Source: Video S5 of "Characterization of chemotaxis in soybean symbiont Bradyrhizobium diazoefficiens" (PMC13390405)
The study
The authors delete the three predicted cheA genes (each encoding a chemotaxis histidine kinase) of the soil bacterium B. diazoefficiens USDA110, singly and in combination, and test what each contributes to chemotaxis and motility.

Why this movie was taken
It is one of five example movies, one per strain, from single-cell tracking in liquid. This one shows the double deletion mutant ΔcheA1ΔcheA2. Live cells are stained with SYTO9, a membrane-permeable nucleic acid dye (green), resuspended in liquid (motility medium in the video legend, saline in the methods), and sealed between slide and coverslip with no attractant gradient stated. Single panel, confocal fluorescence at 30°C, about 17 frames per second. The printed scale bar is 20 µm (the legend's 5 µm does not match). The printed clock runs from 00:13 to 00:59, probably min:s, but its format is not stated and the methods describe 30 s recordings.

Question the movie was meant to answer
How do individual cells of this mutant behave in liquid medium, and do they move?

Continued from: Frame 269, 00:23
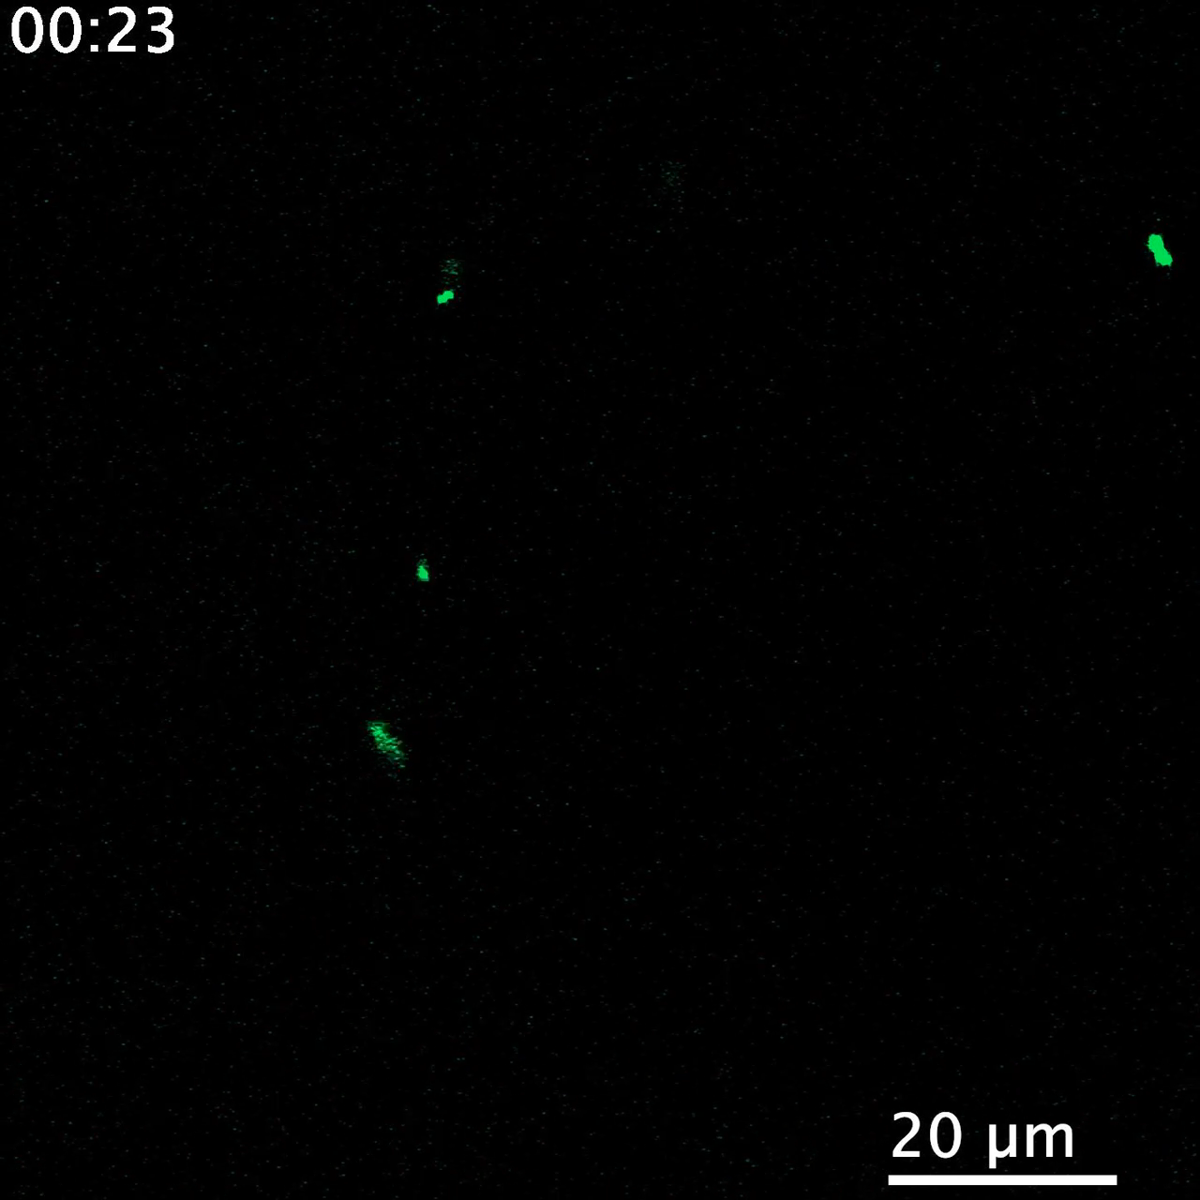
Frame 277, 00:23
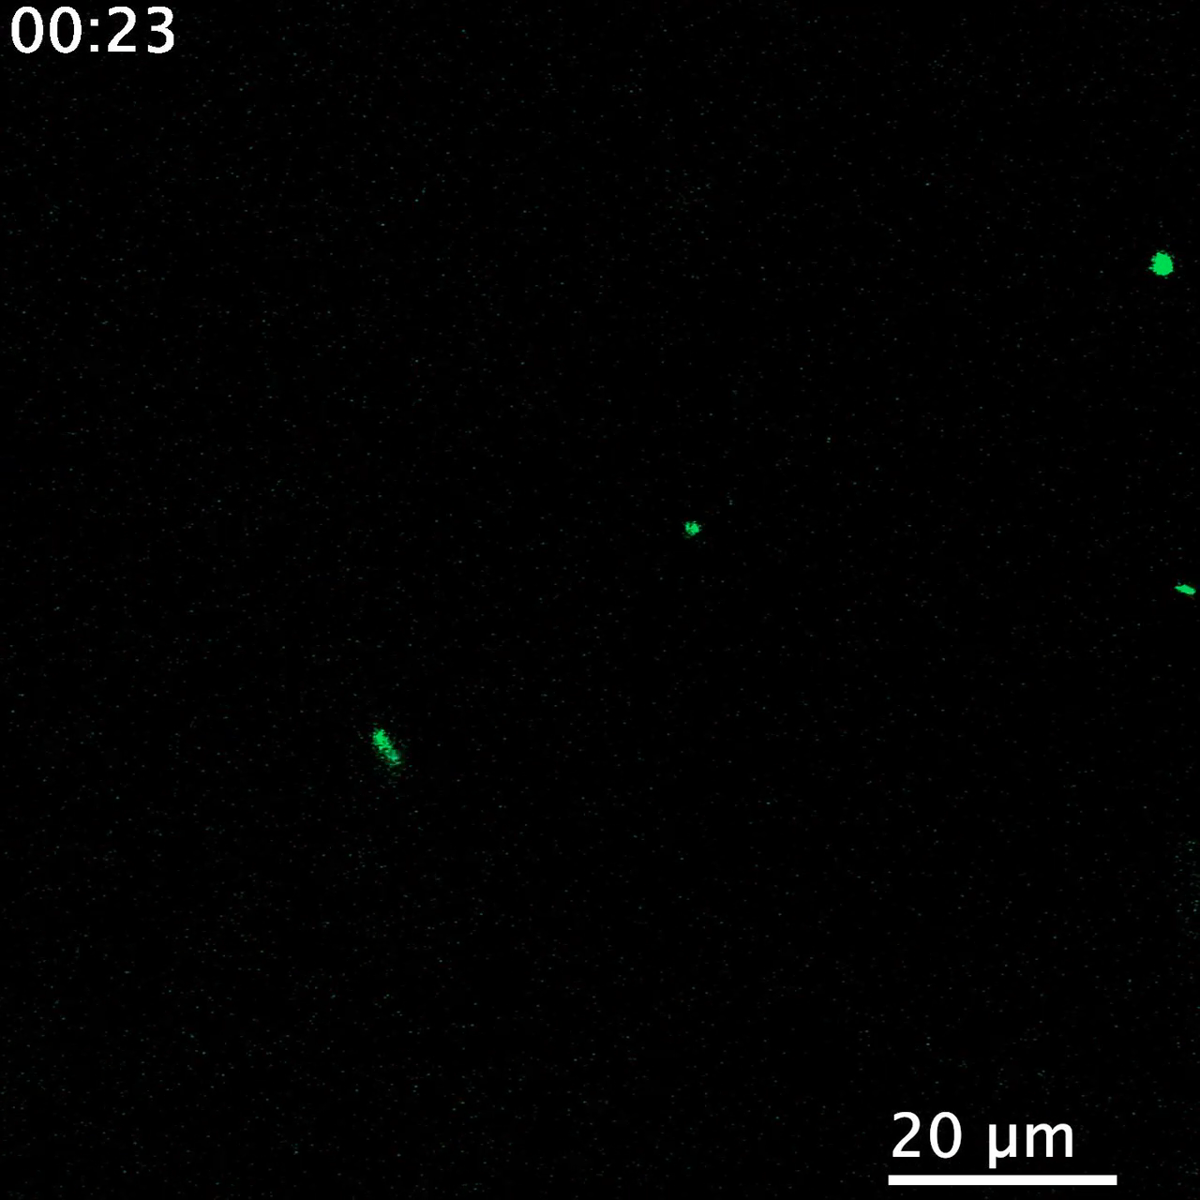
The mutant population still shows both behaviours, and the swimmer of the last interval keeps going. In its next sighting it has passed the fading small cell by about 3 µm, still near 20 µm/s, and then leaves the focal plane. A second compact cell closer to the lower rod shifts less than 1 µm before vanishing at the same time, while the lower rod stays put and sharpens slightly. That argues against a simple focus shift and fits independent depth movement, by flagellar thrust or by diffusion from the plane's margin.

A small cell then appears mid-field and moves about 3 µm between its two sightings, roughly 18 µm/s, so it is probably swimming too. Reaching it from either lost cell would need a speed several times higher, so it more likely came from another depth. The cell at the field edge below the upper rod edges back into view; it is probably the small edge cell seen before, wandering across the field's boundary.

The upper rod moves only about 1 µm, but passes from an elongated, waisted shape through an oval to a disc. It probably tips toward end-on, so tilt does shorten this cell here, with Brownian rotation or weak thrust as possible causes. The waist could mean division, but one view cannot establish that.

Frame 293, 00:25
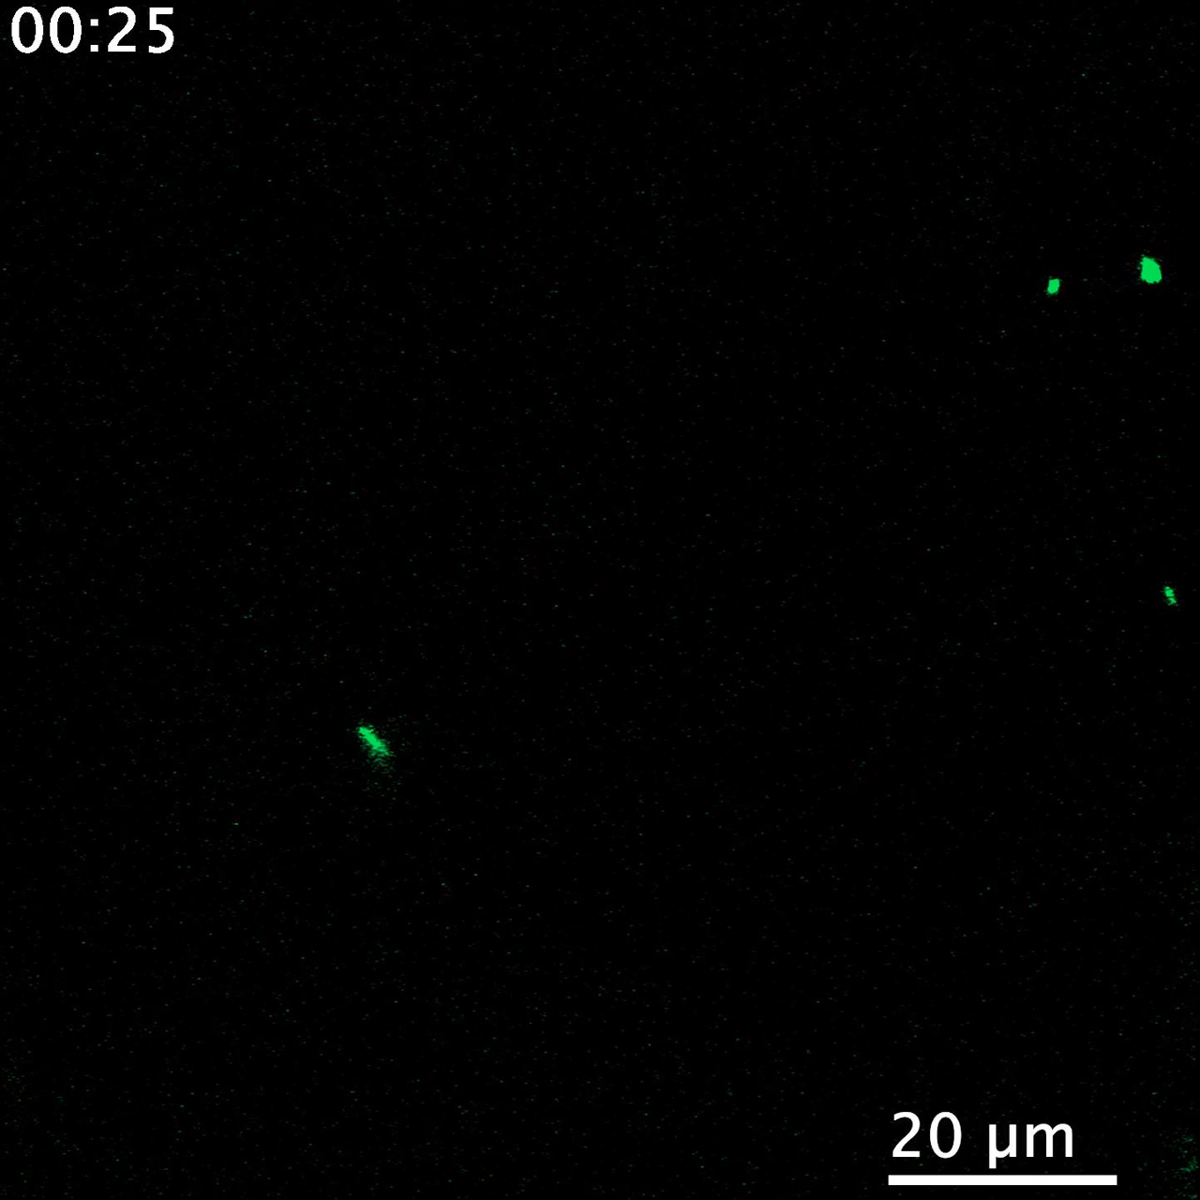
Another probable swimmer shows that flagellar thrust still recurs in this mutant, now along a more strongly curved path. It enters at the field edge just above the upper rod, fades as it moves inward, then sharpens again on that rod's inner side. It covers about 15 µm in just under 0.9 s, about 18 µm/s, close to the earlier swimmers. The path bends by roughly 40° without reversing. CheA3 may still support steering, but Brownian rotation or hydrodynamic curving could bend the path too, so it does not reveal intact signalling.

Its neighbour, the upper rod, shifts only about 1 µm, arguing against a local flow. The lower rod also stays in place, while the mid-field cell drops out of view.

The small cell at the field edge remains, making it more likely a wanderer than a passing swimmer. It moves just over 1 µm and seems to turn by more than 90°, mostly in one sense; weak flagellar torque could contribute, though tilting and Brownian rotation remain plausible.

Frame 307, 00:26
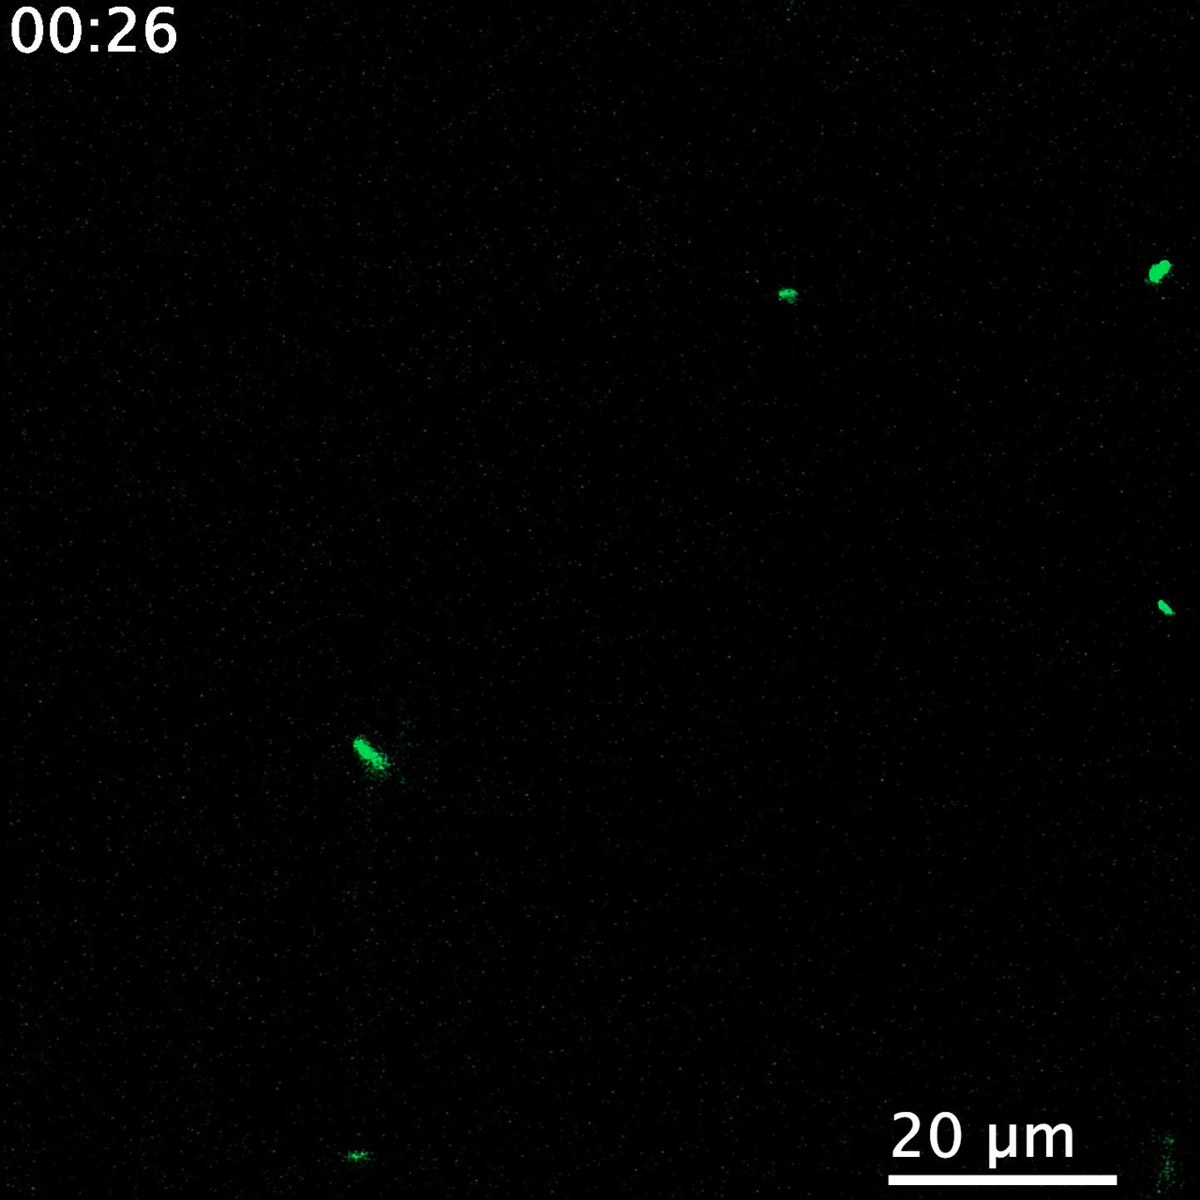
The mutant cell that swam past the upper rod keeps going, giving the longest well-sampled run so far and firm evidence of flagellar propulsion without CheA1 and CheA2. It covers roughly 25 µm in 1.2 s, about 21 µm/s, first inward and toward the lower half of the field, then bending back by some 50°. Its body swings from steep to nearly in line with the path as it goes, as expected of a rod driven along its long axis. It neither reverses nor visibly stops, and it keeps its speed through the bend, so this looks more like curved swimming than a tumble.

Another swimmer crosses below the lower rod in the opposite direction, nearly straight, covering about 12 µm at about 18 µm/s before dimming. Opposed tracks beside stationary neighbours rule out a shared flow.

Both rods move only about 1 µm. The small edge cell also stays put and rocks back and forth, weakening my earlier suggestion of steady flagellar torque.

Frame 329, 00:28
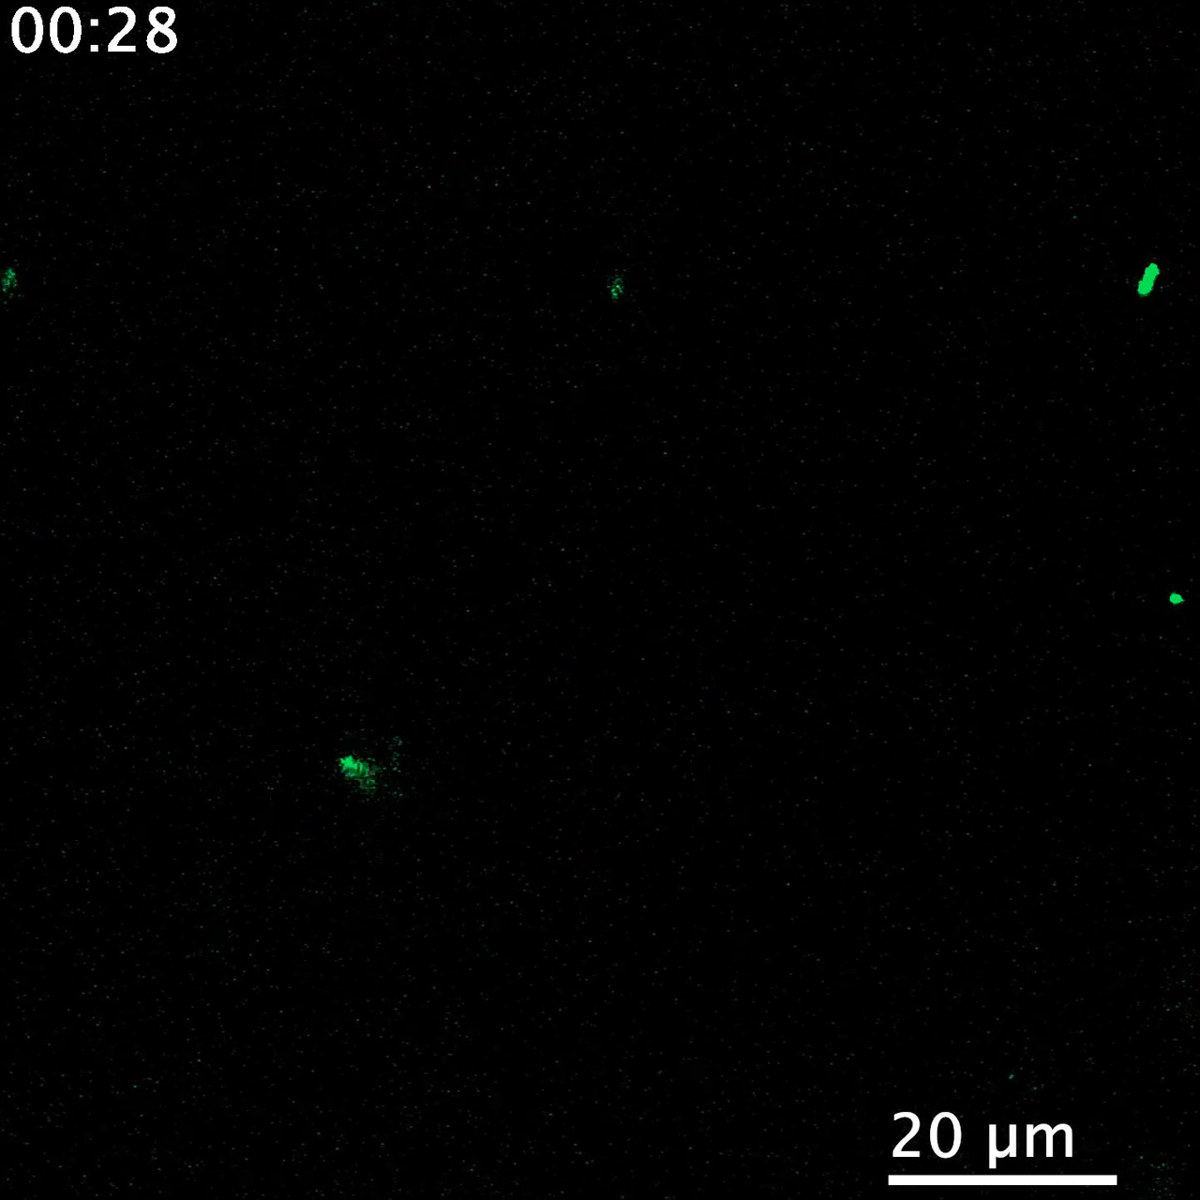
The mutant cell inward of the upper rod, the same long-run swimmer, is still under flagellar power. It covers roughly 17 µm toward the upper field edge in about 0.9 s, near 20 µm/s, and its path steepens gradually without a visible stop or reversal before the cell fades. Meanwhile a second swimmer enters from the edge above the upper rod and moves about 6 µm inward in a third of a second before dimming. A faint cell appears mid-field at the end; it is near enough to be the long-run swimmer, but that would require a sharp turn out of view, so it is not evidence of one.

The upper rod moves only about 1 µm, yet late on its long axis swings by roughly 45° in about 0.2 s. That is fast for Brownian rotation of such a rod, so weak flagellar torque is possible, though tilt could exaggerate the swing. The small edge cell also reorients abruptly while hardly moving.

The lower rod shifts about 1.5 µm and fades unevenly, with one end staying brighter, so it is probably tipping that other end out of focus.

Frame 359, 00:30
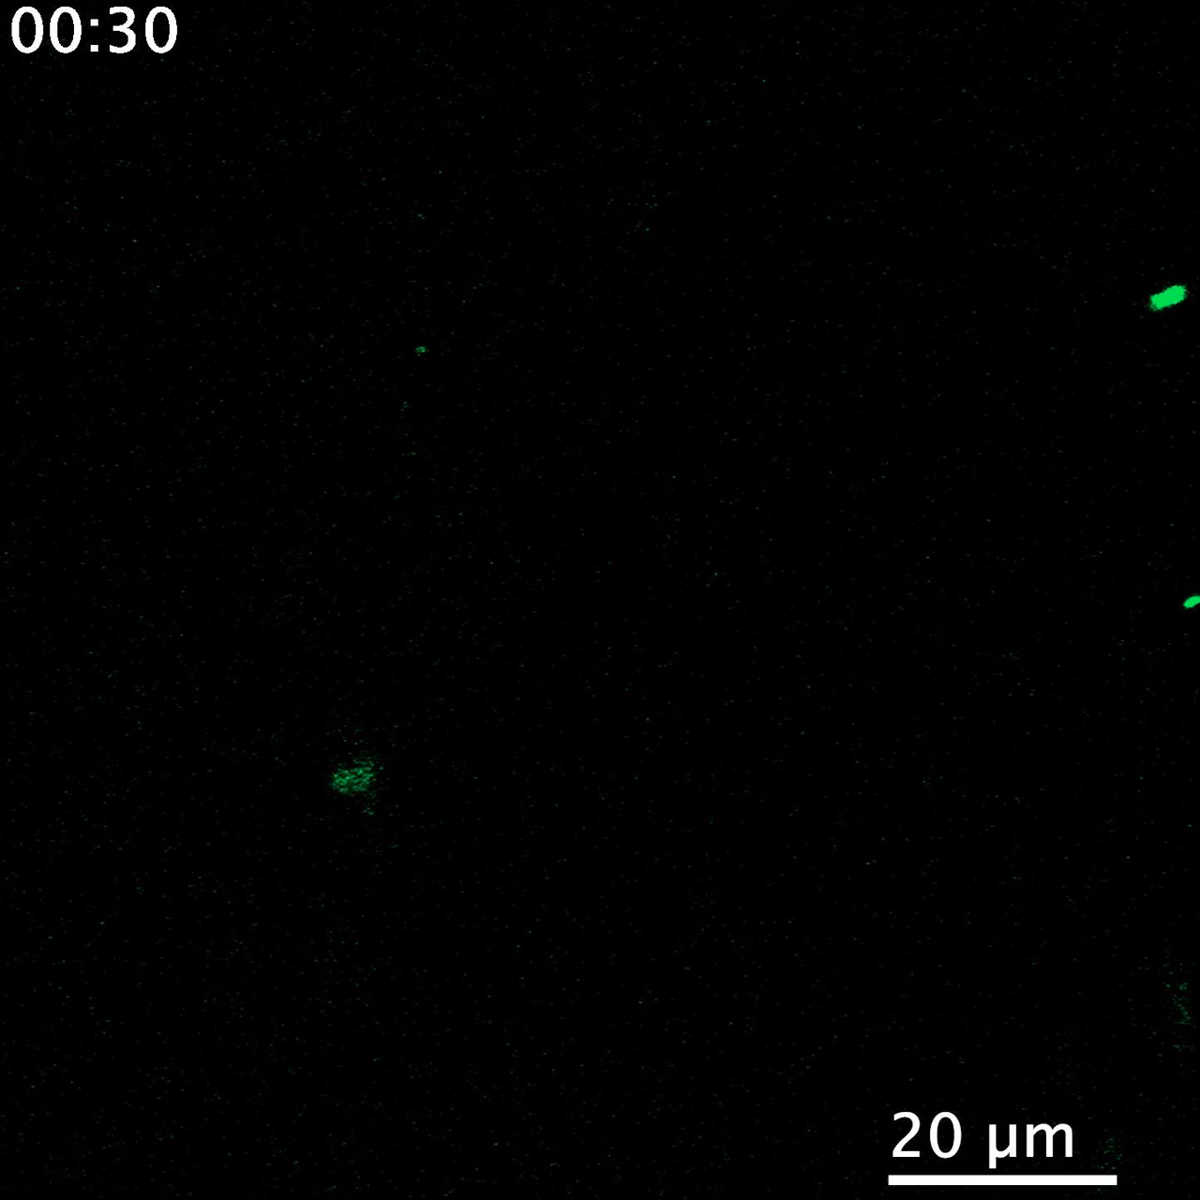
The upper mutant rod is probably being turned by flagellar torque, although it makes no swimming run. Its long axis goes from steep to nearly crosswise, back to steep, then nearly crosswise again, with swings of about 75–110° that each take about half a second and alternate in sense, while it stays about 3 µm long. Tipping out of plane therefore explains little of this, and Brownian rotation would typically give only about 25° per half-second, so my earlier Brownian reading now looks inadequate for this cell. The rocking is not a steady spin; a flagellum that is loosely held or pushes off-axis, or whose motor changes, could produce it. Its slow 2 µm outward shift, partly shared by the small edge cell, may be local drift.

The faint mid-field cell sharpens, stays within about 2 µm for nearly a second, and then sets off: it moves about 10 µm in one general direction over the next 1.2 s, at up to 14 µm/s, slowing as it fades. Its stepwise sightings make one cell starting a run likely, and a second faint cell nearby does not break that link. On the opposite side another swimmer moves about 6 µm along the field edge at about 16 µm/s. The lower rod fades without moving sideways.

